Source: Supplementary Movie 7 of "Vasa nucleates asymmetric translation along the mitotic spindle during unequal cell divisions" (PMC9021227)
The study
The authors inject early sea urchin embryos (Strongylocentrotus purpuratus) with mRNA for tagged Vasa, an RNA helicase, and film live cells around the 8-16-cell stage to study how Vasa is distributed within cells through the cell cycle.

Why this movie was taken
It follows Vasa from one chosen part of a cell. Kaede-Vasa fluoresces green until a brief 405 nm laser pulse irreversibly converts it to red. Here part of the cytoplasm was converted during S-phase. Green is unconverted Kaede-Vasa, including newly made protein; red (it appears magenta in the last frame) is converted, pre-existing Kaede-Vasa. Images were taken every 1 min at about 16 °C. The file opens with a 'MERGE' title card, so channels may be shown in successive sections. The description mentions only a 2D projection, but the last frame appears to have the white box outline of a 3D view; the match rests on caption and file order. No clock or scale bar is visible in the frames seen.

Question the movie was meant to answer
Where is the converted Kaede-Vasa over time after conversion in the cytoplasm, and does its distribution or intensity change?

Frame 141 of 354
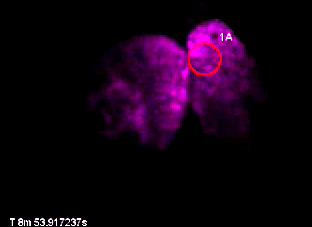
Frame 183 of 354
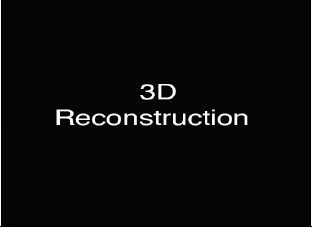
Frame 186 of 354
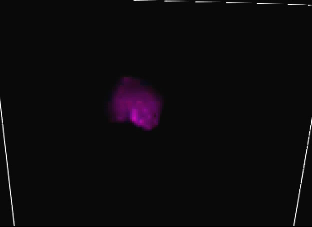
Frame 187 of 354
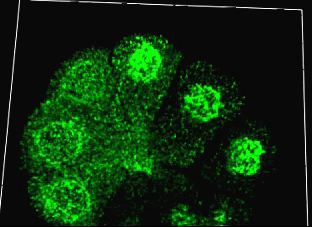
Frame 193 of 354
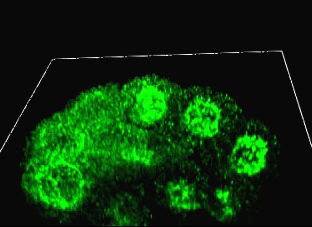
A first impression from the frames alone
Old Vasa loads the meshwork unevenly, as a dense streak on its inner side. Seen: as converted Vasa sharpens from a loose structure into a gapped ring, a bright bar lies on the inner edge, facing the labelled cytoplasm, at about 10.5-12.7 min. The unconverted pool in the merge is dense across its whole extent, with no matching single bar. The structure then stretches into an elongated bar by 16 min. Inference: Vasa nearest the pulse may be captured by one side or aster and exchange only slowly across the spindle. If the asymmetry survives anaphase, one daughter could inherit more old Vasa and helicase-bound RNA. Projection of adjacent labelled cytoplasm could create part of the bar.

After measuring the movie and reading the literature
Old Vasa joins the nearest spindle side
In the one sea urchin cell filmed this way, Vasa protein colour-tagged in one part of the cell before division later lay mostly on the nearest side of the mitotic structure and was still lopsided about five minutes later; whether the daughter cells receive unequal shares was not filmed.

This rests on one cell. The tests that would settle the cause are missing: single optical planes, a spindle marker, a pulse on the other side, and daughters after cleavage.

What is seen. Part of the cytoplasm was converted, turning its Vasa red. When the mitotic meshwork formed, a red streak lay on its pulse-facing rim in 6 of 6 time points from 9:59 to 12:43. In line profiles it is about 2.4-3 times brighter than the labelled cytoplasm beyond it, with a dim gap between. The red share is higher on the near than the far rim in 16 of 16 time points. Green is lower on the near side, so the first reader's uniformly dense green needs correcting.

The lopsidedness lasts but is not fixed. Split into halves, near minus far is 0.27-0.30 at 11:05, 0.18-0.25 at 14:54 and 0.27-0.30 at 15:59. Between the outermost bins, however, it falls from 0.57 at 9:59 to about 0.32 at 13:48, and red on the far side rises. Some mixing or later arrival is likely.

What is inferred. Before the meshwork sharpened, red was still graded across the cell. The simplest reading is that the meshwork took up Vasa from beside it and exchanged it slowly. Cytoplasm overlying the rim in projection could add to the streak: the haze did not fall while the streak rose, although the streak later outlasted it. Depth is untested.

Unequal inheritance is not shown. The meshwork lengthens in green as well as red, and the red gradient lies mostly across that axis. Shares in the two ends are 0.50 and 0.45 at 14:21, 0.51 and 0.49 at 14:54, 0.56 and 0.57 at 15:27, then 0.60 and 0.69 at 15:59, in dim last frames. The film stops before cleavage.

Other movies. None of the three opened repeats this design. Movie 5's half-spindle label stays on its half in 3 of 3 frames. In Movie 6 the near spindle edge keeps label in 4 of 4 frames, but it was probably touched by the pulse and rose from 24 to 36 before 29.

The paper. Fig. S3f pictures this cell, with an arrow on that rim; its plots use one spindle region, and the text reports recruitment at M-phase entry and low mobility afterwards. The gradient is not described in the parts read. Fig. 3g's "equally to both sides" may mean pole-ward halves, so this is not a clear contradiction. It is a modest extension of the paper's own result.

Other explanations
1. Projection of adjacent labelled cytoplasm, 0.15 as main cause. For: max projection, haze as high as 73-104, and haze did not fall as the bar rose. Against: a dim gap separates them, the bar is about 2.4-3 times the next cytoplasm in line profiles and outlasts the haze; it is seen in the 3D rendering, which has a similar viewing direction, so depth is untested.
2. Capture by one aster or pole with unequal inheritance, 0.10. For: bright lower-right end at 13-15 min and lower-right share higher by 0.08-0.13 at 15:59; a check gives 0.60 vs 0.69. Against: 0.50 vs 0.45 the other way at 14:21, 0.51 vs 0.49 at 14:54, 0.56 vs 0.57 at 15:27. No pole marker.
3. Denser total Vasa rather than more red, below 0.05. For: a green rim overlaps the bar's outer edge. Against: red share rises there.
4. Compression, scaling or crosstalk, 0.05. For: display jumps at frames 150-152, heavy compression. Against: within-frame share, 16 of 16 time points.

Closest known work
PMC9021227 (opened, source paper) is nearest: same cell in Fig. S3f, recruitment at M-phase entry, low M-phase mobility, half-spindle label staying put. Left as new: in 1 cell, the recruited label is graded toward the pulse, which the parts read do not describe.
PMC12925329 (opened, keyword search only, no match): Vasa, TDRD and Piwi on the mitotic apparatus; its abstract concerns localisation, not tagged-source loading.
PMC9273622 (abstract only, not opened): C. elegans dynein regulators move to the spindle region after nuclear envelope breakdown; no local tag in the abstract.
Six title/abstract searches gave no closer paper; this is a limited search.

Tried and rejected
- Green-only mask cut out the bar and failed in the last two frames; replaced by hand-placed circles and combined red+green masks. The circles fit the last frames poorly.
- Haze as the whole bar: judged unlikely, not excluded in depth.
- Late 16-min bar as the same streak stretched: not supported, green elongates with it.
- Unequal daughters: tested as halves along the long axis; small, changing sign before 15 min and favouring lower right at 15:59. Cleavage not filmed.
- Repeated frames: each time point is shown about three times; one per time point was used.
- Not run: near/far green comparison in unpulsed neighbouring spindles, which would show whether the green dip is unusual; the other labelled cell; single planes (not available).

